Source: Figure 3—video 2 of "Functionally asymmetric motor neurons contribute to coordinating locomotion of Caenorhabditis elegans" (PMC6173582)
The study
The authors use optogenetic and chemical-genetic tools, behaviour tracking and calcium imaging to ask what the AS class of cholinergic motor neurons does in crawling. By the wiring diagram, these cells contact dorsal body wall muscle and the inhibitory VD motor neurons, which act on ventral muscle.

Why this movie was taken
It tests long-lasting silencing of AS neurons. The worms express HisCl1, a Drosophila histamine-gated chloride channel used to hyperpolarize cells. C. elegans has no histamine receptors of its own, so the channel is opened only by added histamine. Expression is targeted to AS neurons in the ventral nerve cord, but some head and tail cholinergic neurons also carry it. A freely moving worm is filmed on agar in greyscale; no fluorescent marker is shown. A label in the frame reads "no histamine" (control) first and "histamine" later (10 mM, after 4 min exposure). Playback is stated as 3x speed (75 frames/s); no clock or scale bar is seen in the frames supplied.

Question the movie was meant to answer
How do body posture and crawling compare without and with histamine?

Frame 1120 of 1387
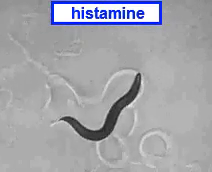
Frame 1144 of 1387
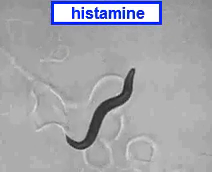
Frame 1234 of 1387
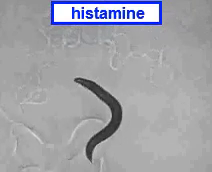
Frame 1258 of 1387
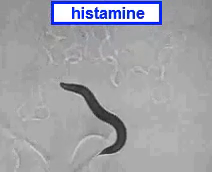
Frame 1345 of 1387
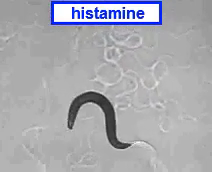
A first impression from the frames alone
The counter-bend starts weak behind the head and deepens as it travels tailward. Seen: behind the head at 1120 and 1258-1268 the counter-bend is slight. As it travels it becomes clear at midbody (1144-1149) and deep in the midbody and posterior body (1307). At 1189 and 1228-1234 a counter-bend that began shallow is most evident toward the tail. Sampled control frames show bends of similar depth along the body. Inference: motor circuits in the body may amplify the weak half-cycle with AS neurons presumably silenced, for example DB neurons with stretch coupling. The weak step would then be its start at the head. Uneven HisCl1 expression along the cord, or silenced head neurons, could give the same gradient.

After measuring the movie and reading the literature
Weak neck bend grows as it travels tailward
In one worm with its AS motor neurons presumably silenced, all eight late bends to the less-favoured side were weak at the neck and deep at the tail, and the bends to the favoured side also grew, though less, along the rear of the body.

When this one worm crawls with AS motor neurons presumably silenced by histamine, it bends deeply to one side and reluctantly to the other. The first reader saw the reluctant bend start shallow behind the head and deepen toward the tail. Tracking confirms this for 8 of 8 late waves (frames 820-1387; one is cut at its start): mean scaled curvature is about 1 at the neck, 4.8 at midbody and 8.2 near the tail. In the clip without histamine, 2 of 5 complete counter waves rise, and only slightly. Changing the smoothing or using simple percentiles does not remove the result.

What is untested comes first. There is no second HisCl1 worm, no histamine-only control, no muscle or neuron signal and no visible ventral side. The one wider test available went against generality: 0 of 4 interpretable movies repeat the full pattern. After ablation, bends on both sides are deep from the neck onward. Silencing segments 3-11 with light stalls the wave. Anterior silencing gives shallow bends with some return near the tail but no neck bias; posterior silencing does nothing similar.

The reader's explanation needs narrowing. Two things are layered. A bias to the favoured side is strongest at the neck; as it fades toward midbody the counter-bend gains 3.5 while the favoured bend loses 0.8. From midbody to tail both grow, by 2.9 and 2.3, and the difference (-0.1 to 1.4) includes zero. The weak step is therefore at the front, as suggested, but the rear growth is not clearly specific to the weak side. A modest side-specific gain remains possible. Time-averaged curvature also climbs again toward the tail, to 2.8, so the bias is not purely at the neck.

Nor is the pattern constant in this worm. The counter-bend at midbody in frame 637 is deep from the neck onward, and backing episodes show deep counter-bends. The front of the body can make this bend in some states.

The paper reports slow, irregular movement and ventral bias, and warns that head and tail cells may be silenced too. Figure 3 and its supplement were opened. The histamine kymograph appears to come from this clip, about frames 151-510, and matches segment angle rather than curvature, so it neither covers the interval nor shows this quantity.

That motor circuits behind the head can generate rhythm is already known in kind, though I read those papers only as abstracts. What is left is one worm's gradient in bend depth. Many worms, a marked ventral side, and head-only against cord-only silencing would decide its cause.

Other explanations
1. Side-selective amplification by body circuits (DB, stretch coupling), the first reader's idea. For: counter +6.5 against favoured +1.5 neck to tail; the midbody-to-tail difference leans its way. Against: the favoured side also grows behind midbody (2.3 v 2.9), an interval including zero. DB and stretch coupling untested. About 0.2.
2. Off-target silencing of head/neck cholinergic cells, or uneven HisCl1. For: the paper admits head and tail cells could be affected; bias greatest at the neck; anterior-only ACR1 did not produce a neck bias (mean 0.1 at 0.2), which points away from anterior AS alone. Against: ACR1 in segments 3-11, sparing the head, gave a favoured-side mean of 3.9 at 0.2, though also 6.4 at 0.6. A source for part (a), about 0.4, not an alternative to it.
3. Persistent turning for navigation, unrelated to AS. For: single worm, curved path. Against: control neck mean 0.2 v 4.3, but that is one short clip. About 0.15.
4. Mechanics: slow crawling, side-slip, old track grooves. Untested; could contribute to part (b), about 0.2.
5. Tracking or thin-tail artefact. Against: control clip through the same pipeline, three smoothings. Under 0.05.

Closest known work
Nearest OPENED paper: the source, PMC6173582 (legends and passages, one long section, not every page). Same movie, slow crawling and ventral bias; it stresses blocked propagation. Left as new: in the later frames the waves do reach the tail and the weak-side bend deepens on the way, 8 of 8 in one worm. Not opened, abstract only: PMC5780042 (Fouad 2018), several parts of the forward circuit can each generate rhythm, secondary rhythms placed in cholinergic motor neurons; the same kind of idea, other manipulations, no side-specific depth in the abstract. PMC7930337, model of ventral-cord rhythm generators. PMC4854516, RME neurons and head bend amplitude. PMC8560089, asymmetric timing of bending. Because none of these was opened, a figure in one of them could already show regional growth. Three searches returned no match.

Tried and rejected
Thin-tail or smoothing artefact: rejected (three widths, flat control). Side-selective amplification as the only cause: not supported, but not excluded as a contributor. Reading bend side from Figure 3BIII: dropped when the panel matched a tangent-angle plot. Repeat in the ablation movie: not found; only 84 of about 151 sampled post-ablation frames were trackable. ChR2 movie: head-tail assignment unreliable, discarded. Waves in 556-775: too few complete; two seeds (607, 637) merge into one wave at the tail, so they are counted once. A check ended with an error after printing the values used; checks failed or gave unusable tracks.

